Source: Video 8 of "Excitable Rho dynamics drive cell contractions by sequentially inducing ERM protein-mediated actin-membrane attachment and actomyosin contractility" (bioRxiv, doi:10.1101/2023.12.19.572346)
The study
The authors film single endothelial cells (HT-HUVEC, hTERT-immortalized human umbilical vein endothelial cells) plated sparsely on collagen. Without directional cues, these cells move randomly and their edges protrude and retract over minutes. The authors use fluorescent reporters to study how the small GTPase Rho relates to these edge movements.

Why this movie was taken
It is one of the example cells used to look at Rho activity over time and space alongside edge movement. The cell stably expresses a RhoB-based FRET sensor; no drug treatment is mentioned. Left, labelled "Membrane": where the sensor is located, in grey (mainly the plasma membrane). Right, labelled "Rho sensor": the FRET/CFP ratio of the same cell, in colour, scaled 0.7 to 1.3; a higher ratio means more Rho activity. No colour key is visible, but blue appears to be low and yellow-orange high. The background is masked black. One frame every 25 s, 0 to 62 min on the printed clock. Scale bar 20 µm.

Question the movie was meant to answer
How does Rho activity vary over time and across the cell, and how does it relate to movements of the cell edge?

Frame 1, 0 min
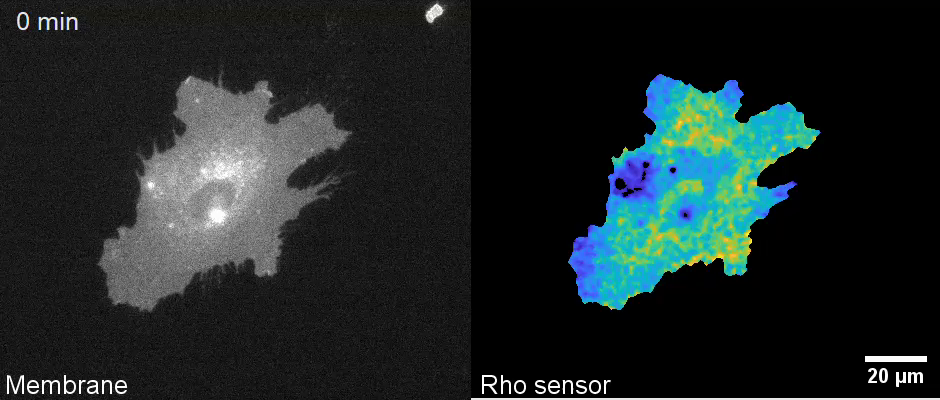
This endothelial cell, alone on collagen with no neighbours or gradient to steer it, must set its own edge behaviour. Actin polymerization, typically driven by Rac and Arp2/3, pushes broad lamellipodia outward. From other work, active Rho recruits ROCK to drive myosin II contraction, which can pull the edge back, and formins, which build actin filaments; Rho has also been reported at protruding edges, so its role here is open. GEFs switch Rho on and GAPs switch it off, and the RhoB-based sensor reports that balance at the membrane. The movie asks whether Rho activity precedes, accompanies or follows edge movement.

At the start the cell has no single front: it extends several lobes separated by concave edges. Thin fibres left beside the deep notch and along other margins are probably retraction fibres, marking where membrane recently withdrew. Rho activity is already uneven. It is low in several broad lobe tips and higher in patches behind them and along some concave, ragged margins, consistent with contraction there, though one frame cannot show direction of movement. Bright perinuclear sensor is probably on endomembranes; the very low ratio around bright puncta and masked holes may be a measurement artefact rather than inactive Rho.

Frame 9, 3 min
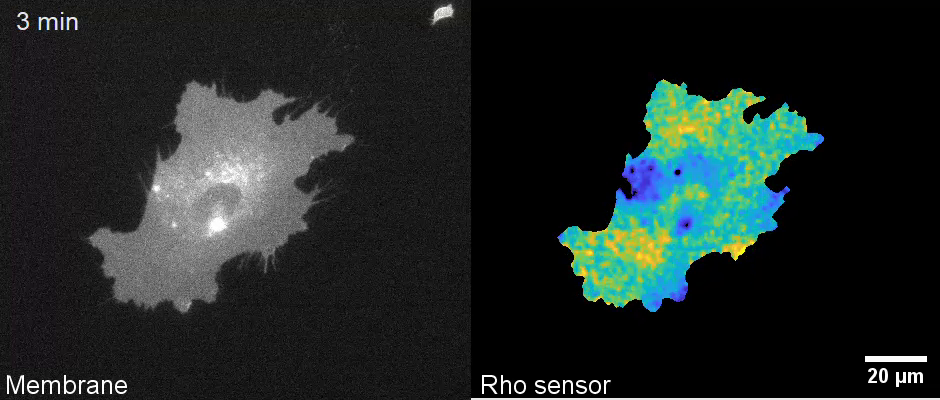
The cell has begun remodelling its edge lobe by lobe, with Rho activity changing separately in each. In the small lobe below and beside the nucleus, Rho rises within the first minute while the lobe still stands out, stays very high through about 2 min, and the lobe then collapses to a stub trailing retraction fibres. This order fits Rho driving ROCK–myosin contraction, although neither is imaged and one lobe cannot prove cause.

Elsewhere the edge advances with low Rho. A new protrusion swells from the underside of the large lower lobe, and membrane spreads into the fibre-lined notch on the opposite side, probably pushed by branched actin. At the top, a low-Rho lobe reaches across the neighbouring bay, then its ratio rises once it has extended. The broad tip of the lower lobe likewise switches from low to higher Rho without collapsing, so moderate Rho does not by itself mean immediate retraction. The flank beside the bright puncta draws in by about 4 µm with no Rho rise at its edge, so a local Rho peak is not required for every withdrawal, though the puncta make the ratio there uncertain.

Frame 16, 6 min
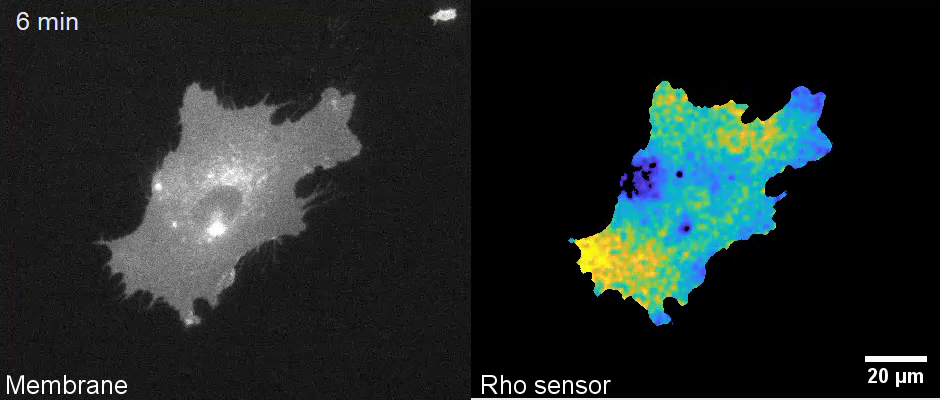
The cell is polarising: one end advances while Rho falls, and the opposite end withdraws while Rho rises. The upper lobe beside the fibre-lined notch shows lower Rho at its tip by about 4 min, then widens and pushes outward. Transient bright lines along its edge are probably ruffles, consistent with Rac–Arp2/3 actin assembly. Higher Rho remains in the lobe's base.

In the large lower lobe, Rho climbs further and concentrates at its outer end from about 5 min, before most of the edge retreat, and is still strengthening there at 6 min. That end then starts to pull in, by about 3 µm so far, becoming jagged and leaving fibres. The earlier rise without collapse may therefore have been an early stage of this retraction; the delay could reflect the time needed to build myosin tension and release adhesions.

Below the nucleus, Rho falls after the collapse and the margin smooths, so activation is a pulse. However, part of the low-Rho underside protrusion also shrinks, so local high Rho is not needed for every retraction; pull from the adjacent high-Rho region may suffice.

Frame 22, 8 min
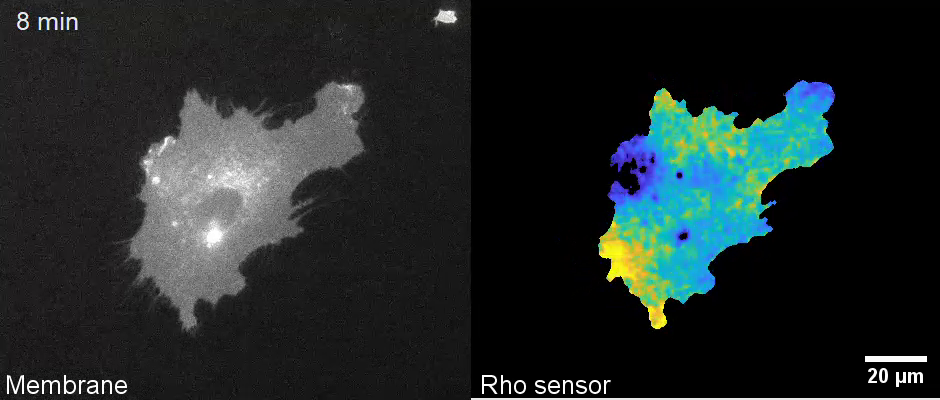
The cell is pulling in its large lower lobe in earnest. The outer end withdraws by roughly 7 µm, leaving fibres, while Rho reaches its maximum at the retreating margin at about 8 min and falls deeper inside. Rho thus keeps climbing after retreat has begun, which fits continuing ROCK–myosin contraction, now concentrated where adhesions are probably being released.

The stub on the same lobe switches from low to very high Rho within about a minute and then narrows. Its tip has stopped advancing and has lost only about 2 µm so far, so most of the Rho rise again comes before any collapse.

Opposite behaviour appears along the flank beside the bright puncta: after drawing in earlier, it turns round and pushes out a ruffling lamellipodium of about 3–4 µm with very low Rho. Part of that signal may be genuine low Rho, although the masked core remains unreliable. The underside protrusion and the upper lobe's tip also ruffle at low Rho, probably through Rac–Arp2/3, and the upper tip gains about 3–4 µm.

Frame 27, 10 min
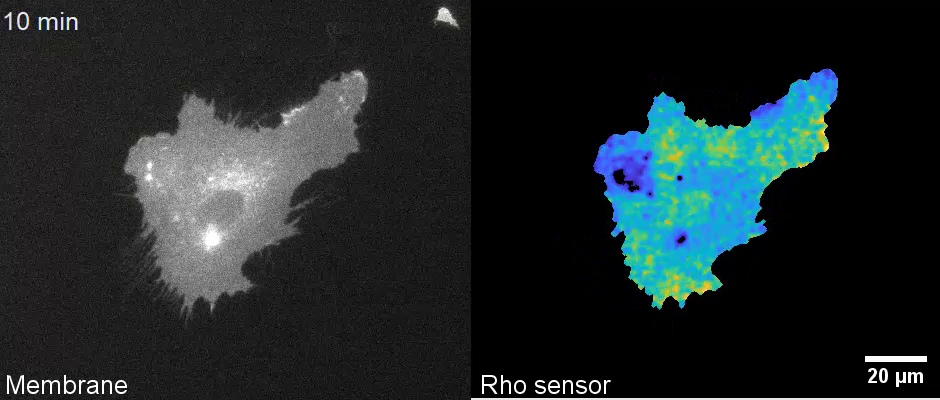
The cell is ending its contraction in the large lower lobe and investing in new protrusions on its far sides. The outer end withdraws by roughly another 7 µm, leaving fibres, while its Rho peak shrinks steadily to near the cell average by 10 min. Retraction continues as Rho declines, so existing myosin tension may outlast the signal; GAPs probably switch Rho off, though neither is imaged.

The stub completes the sequence suggested earlier: it stays long at high Rho, starts shortening at about 9 min, and is nearly absorbed by 10 min as its Rho falls.

The low-Rho flank lobe beside the puncta broadens and advances about 5 µm. On the upper lobe, the notch-facing margin drops in Rho as it ruffles and spreads into the notch, and the tip now gains about 4 µm, probably through Rac–Arp2/3. Rho rises along that lobe's opposite margin without clear retraction yet. The underside protrusion also extends slightly, then its margin gains Rho, a possible prelude to withdrawal.

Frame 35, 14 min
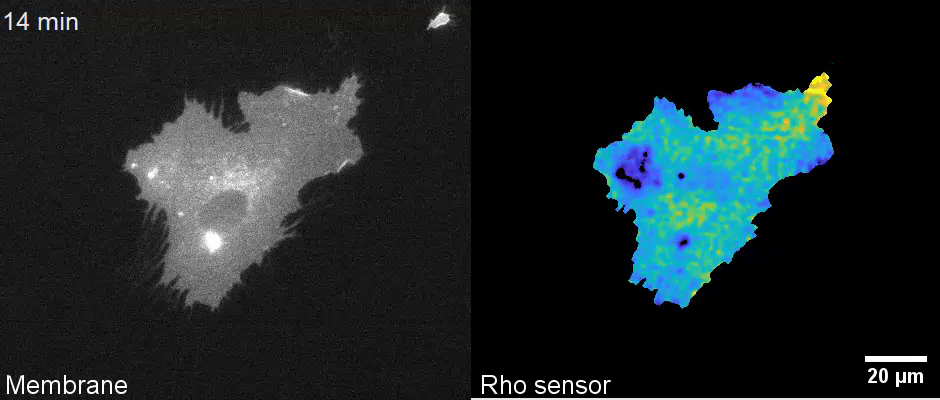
The cell is re-dividing its upper lobe: the notch-facing side becomes the main growth site while the former tip switches to withdrawal. The notch-facing lamellipodium spreads roughly 8 µm with persistently low Rho and a ruffling edge, consistent with Rac–Arp2/3 assembly. Only a few micrometres away, withdrawal follows Rho. The outer margin just behind the tip, where Rho had risen by about 10 min, turns scalloped and draws in slightly from about 11 min, and the tip narrows as that side caves in. Rho then spreads into the tip itself, from low at 11 min to near maximum by 13 min, while the tip has shortened by only 2–3 µm into a fibre-fringed spike. This order fits ROCK–myosin tension building first, though neither is imaged.

Lower on the same margin the outcome differs: the edge holds, loses its raised Rho, and pushes out a low-Rho, ruffling protrusion by 13–14 min. A Rho rise can therefore end in retraction at one point and fade at the next, so it is not a commitment.

In the lower lobe, the last high-Rho corner pulls in and then falls quiet. The flank lobe stalls as its edge returns toward average Rho.

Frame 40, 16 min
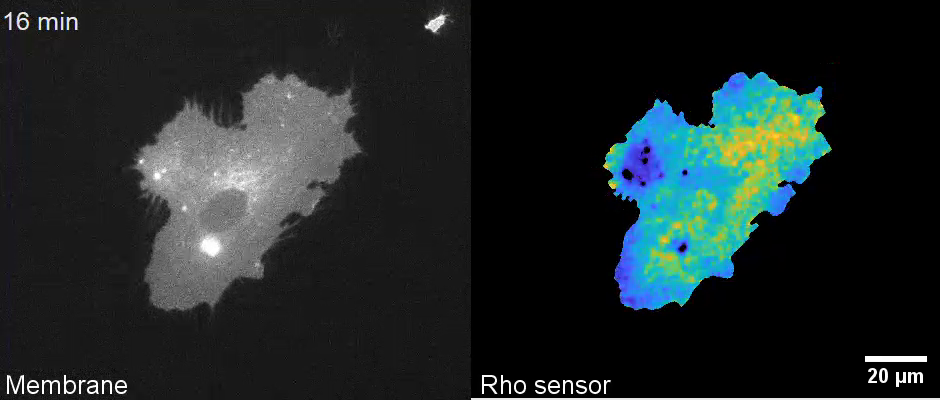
The cell is reopening its lower lobe as a growth site while Rho activity builds further inside. After its contraction ended and Rho fell to average, that lobe's fibre-lined outer margin smooths from about 15 min and advances roughly 6 µm over its retraction fibres, with Rho dropping further as it spreads. This suggests that the same edge can cycle from high-Rho withdrawal to low-Rho protrusion, probably through renewed Rac–Arp2/3 assembly.

A small low-Rho lobe also buds from the concave flank, then narrows slightly. Behind it, a band of high Rho appears by 15–16 min and joins a broad rise across the upper lobe's interior. Rho there may build tension in the lamella while the rim protrudes.

The notch-facing front still gains about 4 µm, but its low-Rho zone shrinks. The former tip shortens as its peak subsides, and the neighbouring low-Rho protrusion turns jagged at average Rho. The flank lobe by the puncta retreats about 4 µm, with higher Rho appearing in small patches at its edge.

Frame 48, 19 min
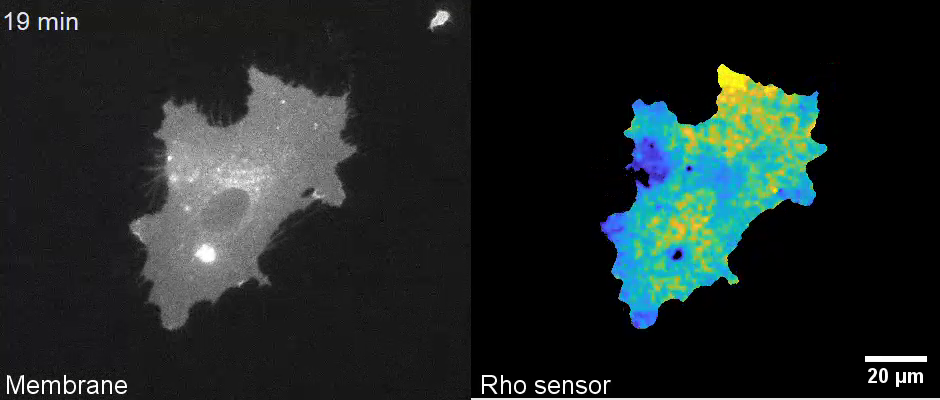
The cell is ending growth at its notch-facing front and confining protrusion to smaller outposts. The front narrows to a knob that still edges outward at low Rho around 17 min, while the neighbouring top margin pulls back a few micrometres. Rho then rises from average at 18 min to the top of the scale by 19 min, with the knob still extended. As in the early small lobe, activation precedes collapse of the tip and may prepare ROCK–myosin contraction there, but the adjoining margin withdrew before this peak.

The puncta-bearing flank lobe retreats roughly 7 µm, leaving fibres, even as its small high-Rho edge patches fade. Pre-existing tension could explain this; the puncta make its very low ratio unreliable.

The lower lobe's broad low-Rho rim breaks into two narrow low-Rho protrusions, each extending about 6 µm, with jagged average-Rho edge between them. The concave-flank bud also advances while the high-Rho band behind it fades, so that interior activity did not stop protrusion.

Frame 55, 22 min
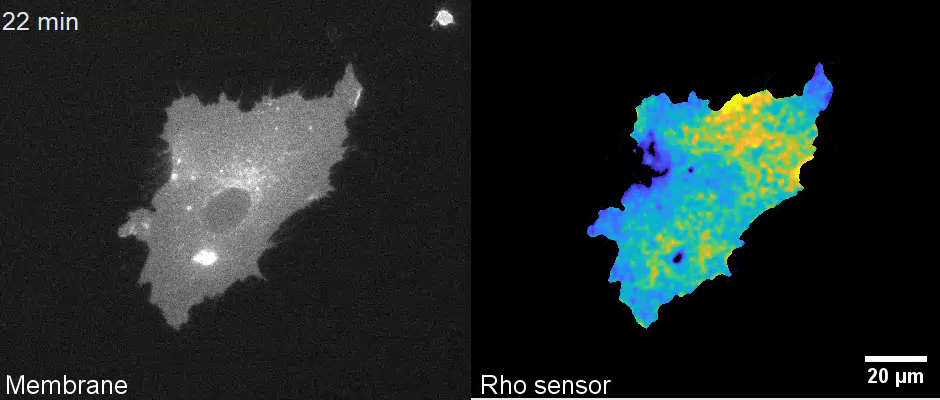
The cell is carrying out the collapse that Rho signalled at the notch-facing knob: after about 2 min at near-maximal Rho with little movement, the knob retreats about 8 µm, mostly after 21 min, while Rho stays near maximum there and spreads along the shrinking margin. The bud on the concave flank repeats this order faster. Its low Rho disappears by 20 min, jumps to the top of the scale at its corner while the corner still protrudes, and the bud is then largely absorbed. Both fit Rho-driven ROCK–myosin contraction following activation.

Between and beside these sites, the edge grows at low Rho. Membrane advances roughly 7 µm into the notch from the puncta side, helping flatten the top margin. The far corner of the upper lobe extends a ruffling spike of about 8 µm, probably through Rac–Arp2/3, although the lobe's interior gains Rho. Rho is therefore controlled very locally.

In the lower lobe, one narrow protrusion still ruffles outward by 4–5 µm; the other stalls as its Rho returns toward average.

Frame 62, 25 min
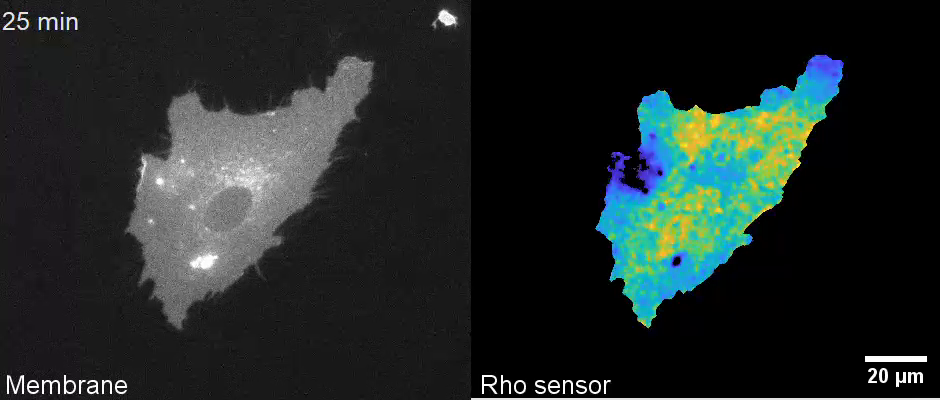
The cell is concentrating its growth at the far corner of the upper lobe, while the high-Rho territory beside it draws its margins in. The corner spike broadens into a blunt, ruffling lobe and its tip advances about 7 µm with persistently low Rho, probably through Rac–Arp2/3.

The former notch-facing front pulls in another 5–6 µm and becomes concave as its Rho peak fades. A small spike farther along this margin goes from low to near-maximal Rho by about 24 min, then shrinks as the high-Rho region spreads there. The concave flank also withdraws about 4 µm at high Rho, leaving fibres. These two margins fit ROCK–myosin pulling, though neither is imaged.

On the puncta side, a new lamellipodium fills the indentation, advancing about 8 µm behind a bright ruffle; its masked, very low ratio cannot be trusted. The old flank tip retreats slightly. In the lower lobe, Rho rises in the interior below the nucleus, yet the underside margin smooths at low Rho.

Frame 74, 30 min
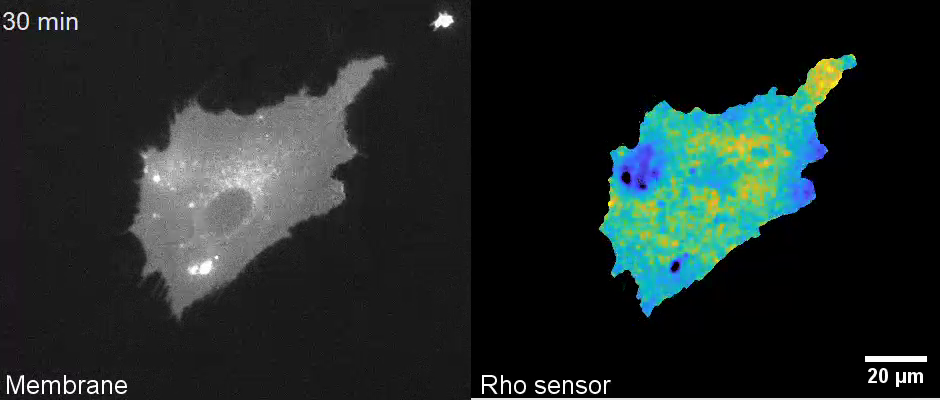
The cell is switching its concave flank from withdrawal to growth while starting to dismantle the corner lobe. Along the flank, high Rho subsides by about 27 min, and over the next minute the edge swells over its retraction fibres. Two low-Rho protrusions emerge, advancing roughly 6–9 µm with a notch between them. Loss of Rho may relieve myosin tension and let Rac–Arp2/3 actin push, though neither is imaged. By 30 min Rho rises in patches behind them, resembling the earlier interior band.

At the corner, Rho stays low until about 27 min, then climbs from 28 min to near maximum in the lobe's body, which narrows as Rho rises. Its thin tip still edges outward about 4 µm at near-average Rho, so lateral squeezing precedes any shortening.

The puncta-side lamellipodium widens and fills its indentation; its ratio stays low even where the mask holes shrink, perhaps partly real inactivity. The lower lobe's end retreats slightly without a strong local Rho peak.

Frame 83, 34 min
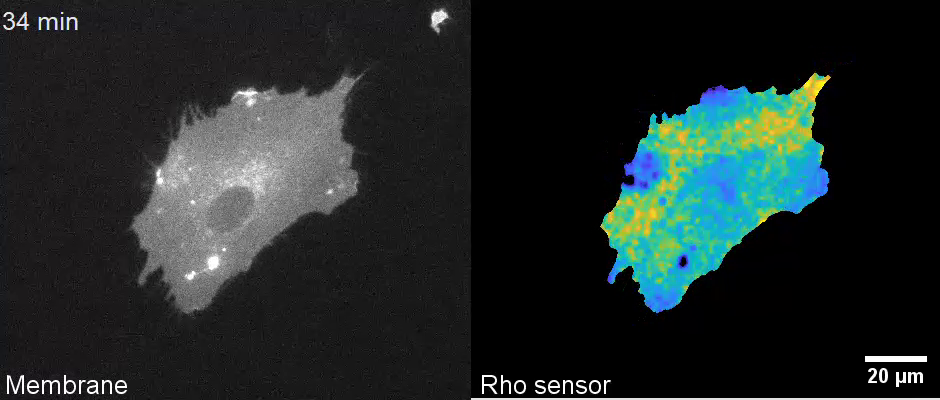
The cell is collapsing its corner lobe while reopening the nearby former notch-facing margin as a growth site. In the corner lobe, Rho reaches the top of the scale by about 31 min and takes over the tip. The lobe then narrows to a spike and shortens by roughly 9–10 µm, leaving a fibre. Activation in the body again preceded shortening, as expected if ROCK–myosin tension must build before adhesions release.

Along the former front, Rho drops locally within the first minute, before most of the advance. The margin then pushes out about 7–8 µm behind bright ruffles, probably through Rac–Arp2/3, while a band of higher Rho persists a few micrometres inside.

The two flank protrusions widen and merge as the notch fills, gaining about 4 µm; their Rho is rising toward average by 34 min. The puncta-side corner retreats about 4–5 µm, leaving fibres, without a strong Rho peak at its edge. The lower lobe's end broadens at low Rho.

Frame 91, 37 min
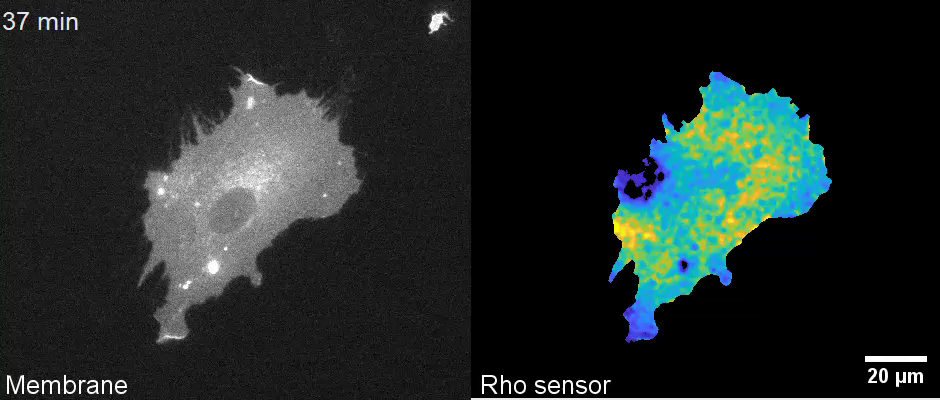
The cell is putting its growth back into the lower lobe while finishing the collapse of the opposite corner. The lower lobe's end, already low in Rho at 34 min, narrows and shoots out about 11 µm as its ratio drops further, then widens behind a bright ruffle, probably pushed by Rac–Arp2/3. A smaller low-Rho bud emerges on the underside.

Meanwhile the neighbouring puncta-side corner repeats the sequence of activation before withdrawal: Rho climbs to near maximum by about 35 min with the tip still in place, and only then does it retreat about 3–4 µm. Directly beside it, the puncta-bearing edge advances about 4 µm; its mask holes enlarge, so its ratio is unreliable.

The upper corner spike is absorbed by about 36 min, leaving fibres, and its Rho peak disappears with it. The notch-facing knob ruffles outward about 5 µm at low Rho, while the margin toward the puncta withdraws. Inside, high Rho extends behind the low-Rho flank rim and toward the underside, without clear retraction there yet.

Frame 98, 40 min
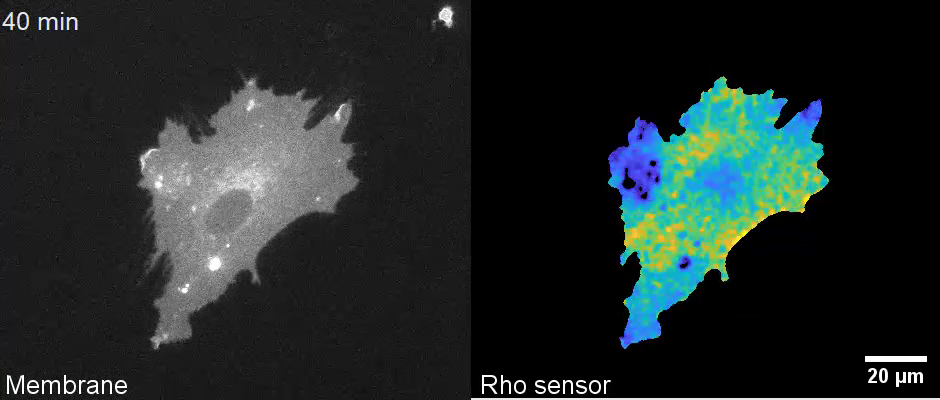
The cell is shifting Rho activity from its interior to the concave underside margin, while starting growth on the opposite side. The high-Rho zone behind the flank rim strengthens toward the underside and reaches the edge by about 39 min, then narrows to a strip along the margin. The low-Rho rim disappears, and the flank turns jagged but draws in only 2–3 µm. The adjoining bud thins as its Rho rises, with little shortening. Both fit ROCK–myosin tension building against adhesions that still hold, though neither is imaged.

Beside the collapsed corner, a low-Rho spike grows about 7 µm from 39 min and ends in a ruffle, while the neighbouring top margin pulls back into a deep notch without a strong Rho peak. The puncta-bearing lobe spreads about 10 µm toward the notch. Its ratio stays very low even where the newly spread membrane lacks large holes, so real inactivity is plausible but unproven.

The lower lobe stalls and narrows as its Rho rises toward average.

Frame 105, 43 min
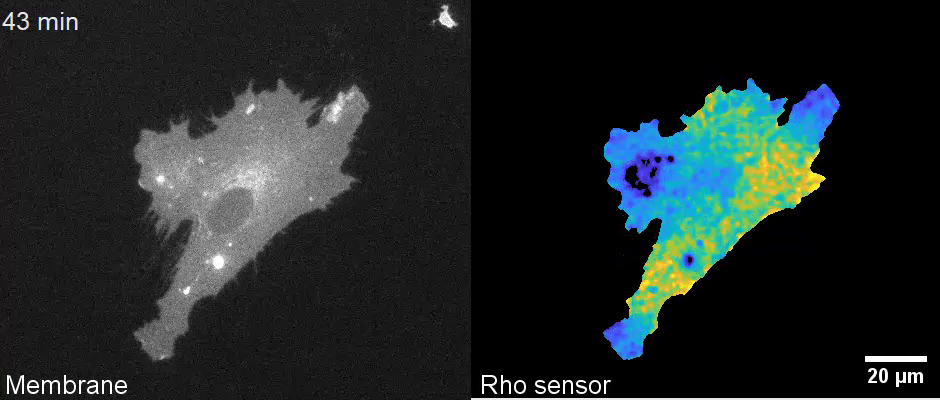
The cell is pinching its lower lobe off from the puncta-bearing lobe by collapsing the margin between them. Rho is already high there at 40 min and concentrates at the edge by 41 min; within roughly the next minute the margin caves in about 10 µm, leaving long fibres. Activation again precedes retreat, and the speed suggests adhesions giving way suddenly under ROCK–myosin tension. Rho then falls around the new notch but rises in the lower lobe's shaft, which narrows.

That lobe's low-Rho end meanwhile spreads into a foot, advancing about 5 µm, while the underside bud is absorbed. The upper corner spike also widens into a ruffling, low-Rho lobe, gaining about 6 µm, probably through Rac–Arp2/3. Directly below it, high Rho fills the adjoining corner by 42–43 min, with only slight withdrawal so far.

The puncta-bearing lobe stalls as its outer membrane rises from very low to moderately low Rho, so its signal away from the puncta may be partly real.

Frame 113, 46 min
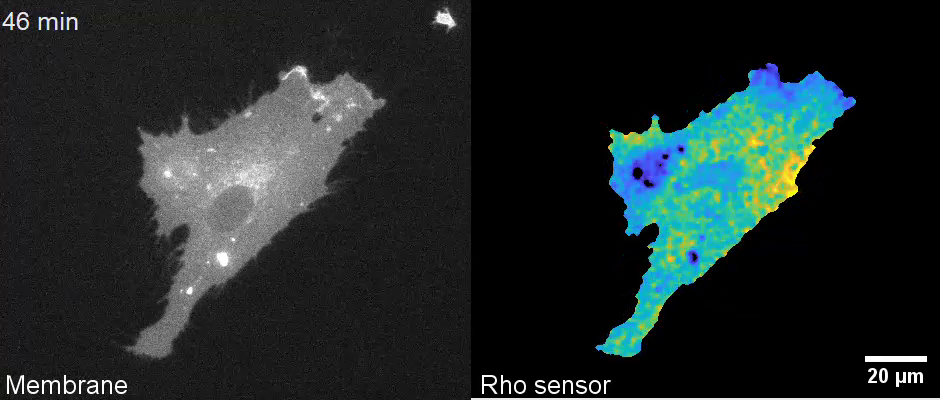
The cell is becoming elongated, with a leading end at the upper corner and a narrowing tail in the lower lobe. Beside the corner lobe, a second protrusion advances roughly 9 µm from the top margin as local Rho falls at about 44 min. The two low-Rho lobes ruffle and spread together, closing the notch between them, probably through Rac–Arp2/3 assembly.

The corner just below, which I noted as high in Rho with little withdrawal, now pulls in by about 6 µm. Rho keeps concentrating at its edge through about 45–46 min, then contracts to a rim. This retreat is steady at about 2 µm per minute rather than sudden, as if ROCK–myosin tension peels adhesions progressively.

In the lower lobe, the shaft's Rho falls to average yet it stays narrow, while the foot's Rho rises to average and it tapers instead of spreading. The puncta-bearing lobe's outer membrane also rises toward average, with a small high-Rho patch at its top edge and only slight retreat. That reversibility strengthens the case that its earlier low signal there was partly real.

